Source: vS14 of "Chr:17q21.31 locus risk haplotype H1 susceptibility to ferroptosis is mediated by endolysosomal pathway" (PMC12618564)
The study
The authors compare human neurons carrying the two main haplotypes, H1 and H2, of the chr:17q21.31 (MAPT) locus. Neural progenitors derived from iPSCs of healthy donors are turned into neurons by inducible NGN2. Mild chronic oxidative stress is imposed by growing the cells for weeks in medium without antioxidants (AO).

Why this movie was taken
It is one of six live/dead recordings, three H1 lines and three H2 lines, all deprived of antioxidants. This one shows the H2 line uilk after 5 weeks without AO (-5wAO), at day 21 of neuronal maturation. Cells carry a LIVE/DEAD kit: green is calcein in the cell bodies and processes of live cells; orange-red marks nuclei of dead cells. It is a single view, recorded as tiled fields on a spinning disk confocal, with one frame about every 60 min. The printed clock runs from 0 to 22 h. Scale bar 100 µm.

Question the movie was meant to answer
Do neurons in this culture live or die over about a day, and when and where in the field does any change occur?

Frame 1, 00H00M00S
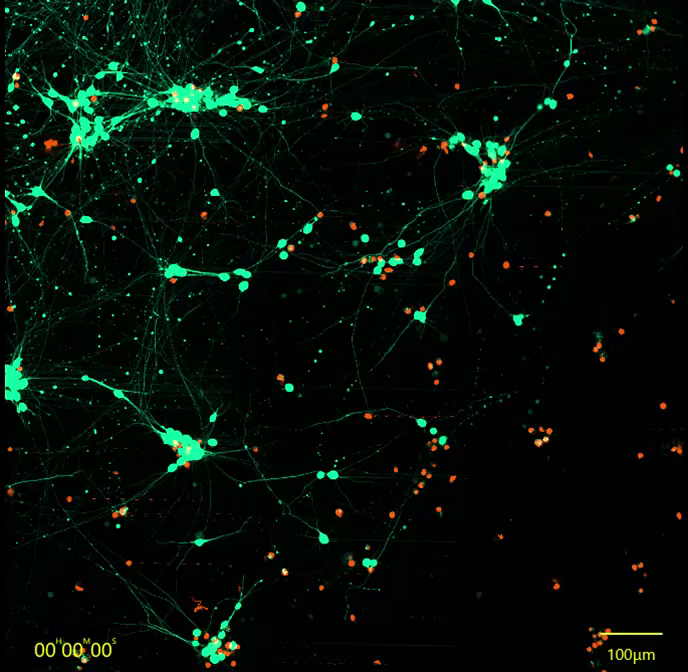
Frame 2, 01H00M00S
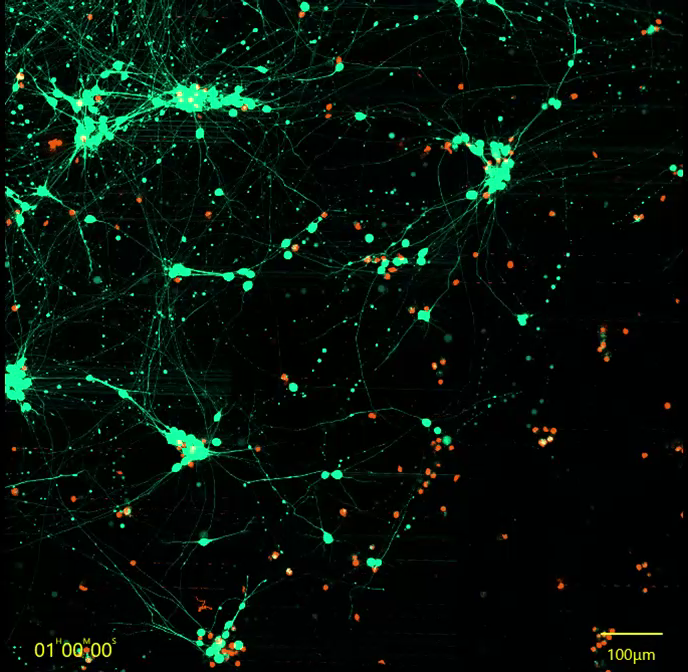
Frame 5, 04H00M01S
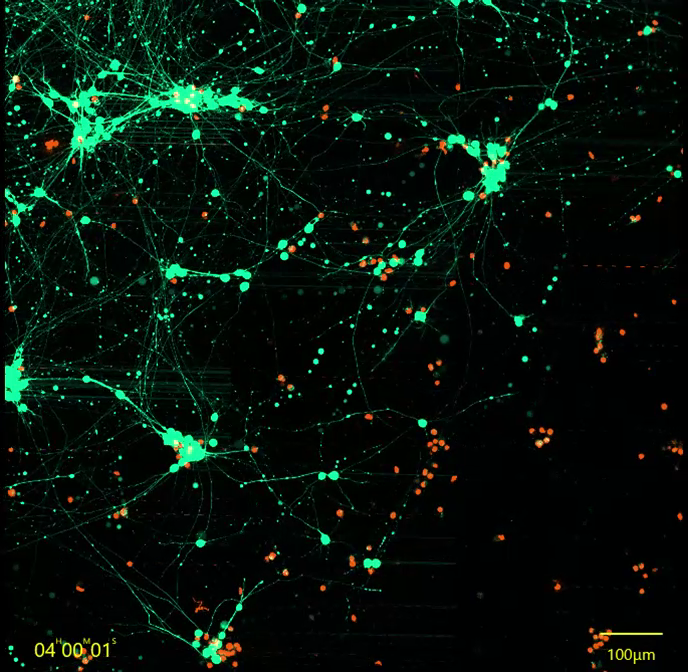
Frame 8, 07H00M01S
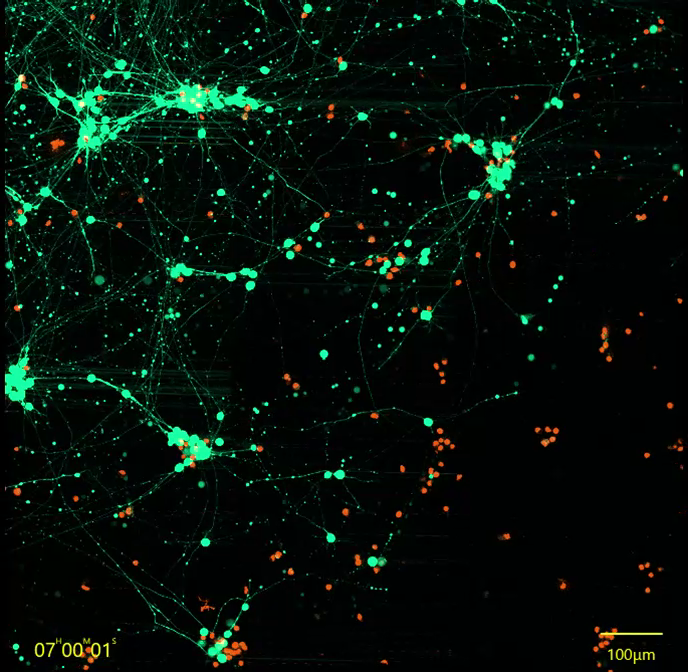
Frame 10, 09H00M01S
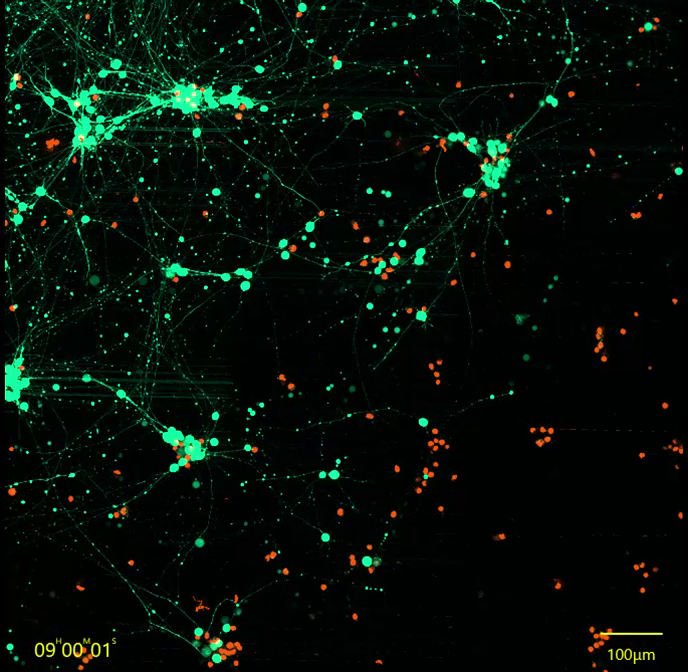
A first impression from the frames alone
Beads grow and apparently fuse into large sealed spheres, which then lose calcein abruptly. Seen: small beads become fewer, larger spheres while the strings between them fade. Two touching swellings become one by 6-7 h, and most large spheres pale or disappear by 8-9 h with no nucleus in their place. Known: spheroids on injured mouse axons enlarge and rupture. Inference: a similar grow, merge and rupture sequence may run here without a cut, during chronic stress. Alternatives: osmotic swelling, overlap in projection, detachment, or dye loading making existing beads visible.

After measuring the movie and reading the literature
Swollen neurite beads occasionally merge, then vanish
In antioxidant-starved human neurons, some swellings along nerve fibres grow over a few hours, and in three places neighbouring swellings appear to run together into one rounder ball, which later loses its dye either within an hour or by slow fading.

As neurites degenerate, their contents gather into round swellings. The first reader saw these grow, fuse and abruptly lose calcein. What survives is narrower: three fusions (two clear, one likely) in two of five stained movies, with abrupt loss after one of the three. The tests that would prove fusion and rupture, a membrane marker, unsaturated stacks and minute-scale frames, could not be run on these files.

The best case lies below the central gap. Three beads, the larger two about 5 µm across at the start, reach about 10 µm by 4 h. They touch at 5 h, become a ball with a bud, and by 8 h form one round 14.6 µm sphere close to the beads' volume-weighted centre. At 9 h the site is black, without a nucleus. The shape change argues for coalescence and against overlap. Yet summed cubed diameter is 1.44 times its value before contact, and the merged object shrinks slightly afterwards, so volume is not shown to be conserved. The sphere may have burst or floated away. In the bundle, three of four spheres pale and go by 9 h; one remains at least to 15 h.

Across the field, beads nearly double in number in 5 h, but their median size stays flat. Only 42 of 275 small early tracks reach 5.5 px, and part of the early growth coincides with rising dye signal. Automatic merge counts equal their time-reversed control in this movie and exceed it only 11 to 5 over five movies, so I give no rate.

Growth repeats clearly in the two other H2 movies, weakly in one H1 movie and not on the median in the other. The antioxidant-fed movie has no spheres, but is younger, shorter and more magnified. Bead counts peak 3.4-5 h after imaging starts in all five stained movies, so light, dye or handling may set the timing.

The source paper already describes blebs that enlarge as axons thin before death, and reports them absent in H2 at day 8; the later H2 films contain them. It uses these films for the spread of death. I could not see the Fig. S1 panels themselves. Sealed swellings that enlarge and burst are established in cut mouse axons, and enlarging swellings after hemin.

Only the merging step may be new. Its cause, and whether membranes really fuse, are untested; a stained antioxidant-fed control under the same light is the first thing needed.

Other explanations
1. Detachment or focus loss instead of rupture. FOR: the fused sphere vanishes in one interval with no ghost. AGAINST: other spheres pale in place over 2 or more frames; neighbours stay sharp; no synchronous loss. About 0.4 for the fused sphere, 0.15 for spheres in general.
2. Dye loading and saturation enlarge existing beads. FOR: mean green rises 15.9 to 20.2 in 3 h, when most growth is seen; clipped spots widen as they brighten. AGAINST: 6.1 to 6.5 px growth after green levels off, and it cannot move bead centres together. About 0.15 as the whole account of growth, and likely a contributor.
3. Overlap in projection. AGAINST: the round final outline. About 0.1 for the string; likely for bundle events, where merged masks later re-separate.
4. Light, dye or handling starts the beading. FOR: bead counts peak 3.4-5 h after imaging starts in all five stained movies, whatever the line or culture age. AGAINST: the paper reports blebs in bright field in H1 -5wAO (its Fig. S1E). Not excluded; about 0.35 as a contributor.
5. The sphere is a cell body. AGAINST: built from 5 µm beads, no red nucleus after loss. About 0.05.

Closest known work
NEAREST: PMC8612704 (opened): in cut mouse sensory axons small swellings appear, enlarge, retain GFP and exclude dextran, then lose GFP and admit dextran, read as bursting. Same: grow, sealed, lose contents. Differs: axotomy, mouse. Left as new: only the merging of neighbours, in uncut human neurites.
PMC7508847 (opened): injured mouse sympathetic axons; calcium-rich spheroids grow and rupture.
PMC11581001 (opened): spheroid fates are shrinking, breakdown, uniform disappearance; in vitro 95% uniform.
PMC8534012 (opened): hemin-treated cortical axons; swellings enlarge, or moving swellings halt.
Merging was not in the passages returned from any of the four; none was read in full.
PMC10987646 (not opened, search listing only): NINJ1 and membrane rupture in ferroptosis.
PMC12618564 (source, opened in passages).

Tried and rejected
Automatic merge counting: the loose detector returned 5/17/8/0/1 events (main, vS13, vS12, vS10, vS09), with false ones on inspection, including a soma at the image edge and beads that only fade. The strict version against time reversal: main 1/1, vS13 3/2, vS12 6/1, vS09 0/0, vS10 1/1; no frequency is claimed. It did not list the vS13 event seen by eye, so it also misses real ones. Volume conservation came out at 1.44x in main and about 1.3x in vS13; not decisive with saturated beads. A radial profile of pale bundle spheres was unusable because neighbours entered it. The abrupt/pale split is approximate, since 'pale' includes lost tracks. A synchronous focus jump was looked for and not seen.

